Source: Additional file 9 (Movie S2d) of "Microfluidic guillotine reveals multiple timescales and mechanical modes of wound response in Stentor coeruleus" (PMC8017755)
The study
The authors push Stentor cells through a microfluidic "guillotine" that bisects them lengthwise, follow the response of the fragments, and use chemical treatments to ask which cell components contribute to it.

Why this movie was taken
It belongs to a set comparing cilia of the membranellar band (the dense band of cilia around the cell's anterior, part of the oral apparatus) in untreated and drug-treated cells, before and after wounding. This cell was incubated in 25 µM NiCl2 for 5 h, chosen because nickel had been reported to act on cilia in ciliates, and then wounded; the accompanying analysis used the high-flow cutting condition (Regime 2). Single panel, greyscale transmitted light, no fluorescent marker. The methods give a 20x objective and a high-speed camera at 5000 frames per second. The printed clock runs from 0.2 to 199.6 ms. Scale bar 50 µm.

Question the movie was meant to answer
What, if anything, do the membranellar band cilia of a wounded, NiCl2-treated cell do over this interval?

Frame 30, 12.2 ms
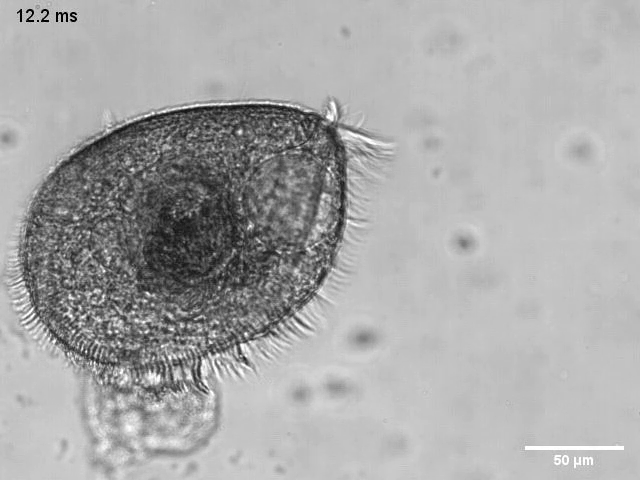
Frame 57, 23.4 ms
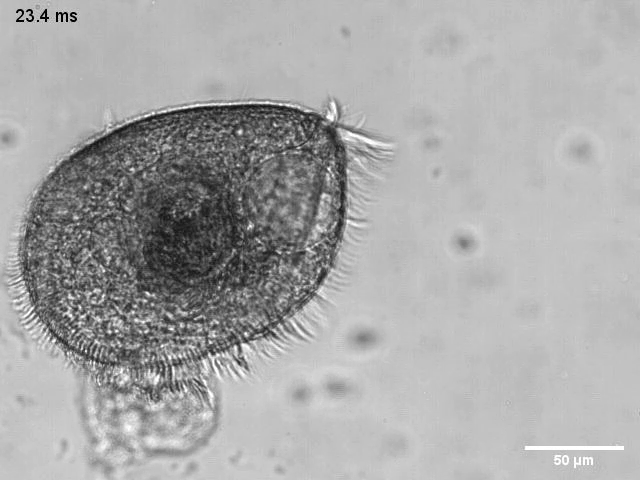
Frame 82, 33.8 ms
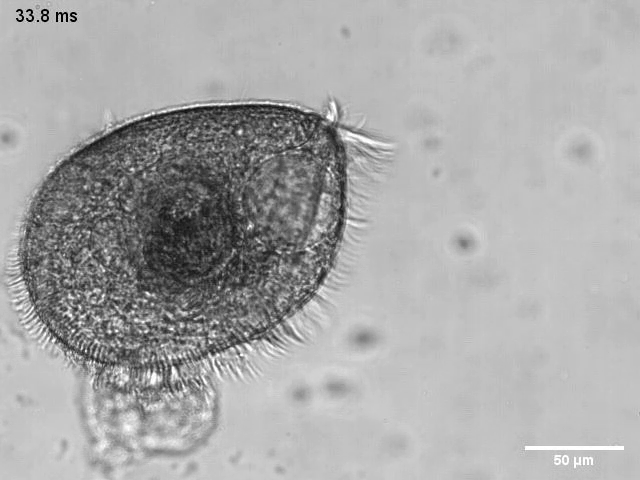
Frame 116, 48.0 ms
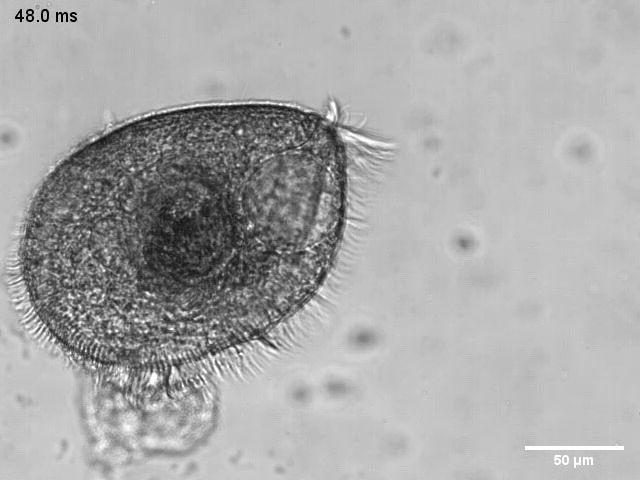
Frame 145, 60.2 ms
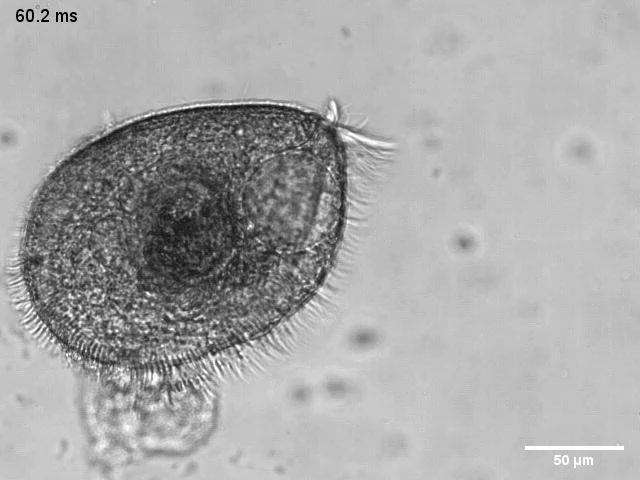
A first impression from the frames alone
Bends may travel at near-normal wave speed but about twice the normal spacing. Frames and notes: bunches stand at the outer flank near 10 ms, about 20 µm closer to the lobe near 45 ms, just beyond the lobe near 75 ms, and at the lobe edge near 112 ms, about 55 µm from the start. That is roughly 0.54 mm/s. The second pass, from the outer flank (about 125 ms) to the inner flank (about 160 ms), gives about 0.57 mm/s, and a plate then rises just beyond the lobe by 195-199 ms. Bunches visible at the same time lie about 50-55 µm apart. The untreated companion cells gave about 0.55-0.6 mm/s with 42-45 ms cycles, so a wavelength near 25 µm. Inference: wave speed may be preserved while frequency halves and wavelength doubles. This revises the summary's 'slow and broken' wave. Speed would then be set by the delay in coupling between neighbours, and frequency by each membranelle's own rhythm, with nickel acting mainly on the rhythm. Against it, there are only two passes, the hook at 143 ms does not fit, and the bend seems to slow over the lobe.

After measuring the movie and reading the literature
Nickel-slowed cilia pass bends only short distances
In one nickel-treated, wounded Stentor, a few membranelles still bend slowly and pass the bend one way over roughly 12 µm, but the 200 ms movie does not show that wave speed is kept while spacing doubles.

The claim needs three tests: a single wave fit beating shuffles, a 50-55 µm spacing, and repeat cells. The first two came out against it and the third cannot be run with one comparable cell.

The method sees waves. With the same unrolling, both untreated cells give one clean wave: 22.5 Hz, 24 µm, 0.54 mm/s unwounded; 17.5 Hz, 26 µm, 0.46 mm/s wounded.

In the wounded nickel-treated cell most plates are quiet and some hook strongly. At five sites that fired more than once the intervals were 119, 119, 124, 89, 79 and 57 ms: slower than controls, but irregular.

Hooks visible together are not 50-55 µm apart. Correlation peaks near 30 µm in 12 of 12 variants and near 64 µm in 11 of 12, and is negative at 52 µm in 9 of 12. Speed depends on which hooks are joined: 0.58 mm/s by the reader's linking, 0.24 by another, 0.40 for the second pass, 0.19 for the inner track. A free fit prefers 0.51 mm/s and 62 µm, but with p=0.385; 9 of 12 settings prefer 0.40-0.55 mm/s, yet only 1 of 12 is significant. The p=0.013 at his speed used a speed taken from this movie.

What survives is local. At 4-8 µm, directed correlation is z 3.2-7.1 in 4 of 4 choices, including near the cilium bases, where sideways sweep matters least; controls give 8.7-16.5. Base-level event pairs do not confirm it (p=0.427 and 0.067). Beyond 14 µm no setting shows positive order (0 of 12), but that test aliases in the control and cannot decide. The unwounded nickel cell has no consistent direction. I therefore withdraw order along the band as shown, and keep it only over about 12 µm in one cell.

The likeliest reading is incomplete block with short-range passing of activity. Nickel as cause, dynein as target and the coupling mechanism are untested here.

The paper reports suppression and no clear wave in six cells per group. Its nickel panels are nearly flat and its autocorrelation stops at 20 µm, so it does not measure this residue, though its summary is a fair first approximation. The nearest paper, on regenerating Stentor (PMC7017328), already shows short incomplete waves, and equal speeds at 16.1 and 20.8 Hz. What remains new is small: local one-way activity in one of two nickel-treated cells. Preserved speed with a longer wavelength is open, not shown.

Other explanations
(1) Speed kept, wavelength lengthened (about 12%). For: 9 of 12 best-fit speeds at 0.40-0.55 mm/s; 62-67 µm peak in 11 of 12 variants; p=0.013 at the claimed speed. Against: 1 of 12 free fits significant; 27-34 µm peak in 12 of 12; pass B 0.40 and inner track 0.19 mm/s.
(2) Wavelength kept near 31 µm, speed falling with frequency to about 0.23 mm/s (about 15%). For: Fourier peak; 27-34 µm spacing; negative far correlation would be expected from aliasing. Against: shallow slopes can come from single cilia; event R at 0.25 mm/s is 0.31-0.50; best free-fit speed is 0.15-0.25 in only 3 of 12.
(3) Independent twitching, apparent order from sideways sweep of single cilia (about 8%). For: order falls off within about a cilium's sweep; base event pairs not significant. Against: base-level correlation z 3.2 and 5.6; unwounded nickel cell, with the same sweeps, lacks a consistent sign.
(4) Compression or timing artefact: blocks visible inside the cell, but hooks are large and last tens of frames. Rejected.

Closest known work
PMC7017328 (opened), nearest: Stentor membranellar band, 0.58 mm/s at 16.1 Hz in a control and 0.57 mm/s at 20.8 Hz in a late-regenerating cell; earlier in regeneration, intermittent waves rarely beyond one or two wavelengths, "local but not global coordination". Same: short broken waves in the same organelle, and equal speed at different frequency. Differs: regeneration, not nickel, and a small frequency range. It cites Sleigh 1956/1957 on frequency and coordination in Stentor; not readable here, a lead only.
PMC4528573 (opened): Volvox waves broken by phase defects, attributed to local frequency biases.
PMC8017755 (source, opened): nickel suppression only.
PMC9940908: found, not opened.
Left as new: short-range one-way residual activity in one nickel-treated cell.

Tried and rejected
First margin trace sat off the cell on the right flank, redone. Direction-fraction test with 8 µm blocks was uninformative (p=0.387). My earlier evidence for order (22 of 30 pairs, p=0.004; z 3.4-4.7) is downgraded: it used distances of 4-22 or 8-18 µm, where the control aliases, and small blocks that keep single-cilium sweep; retested in checks. Global wave fit not significant. Cannot be run here: dose range, many cells, longer clips, the full 5000 fps recording. KI movies not opened.

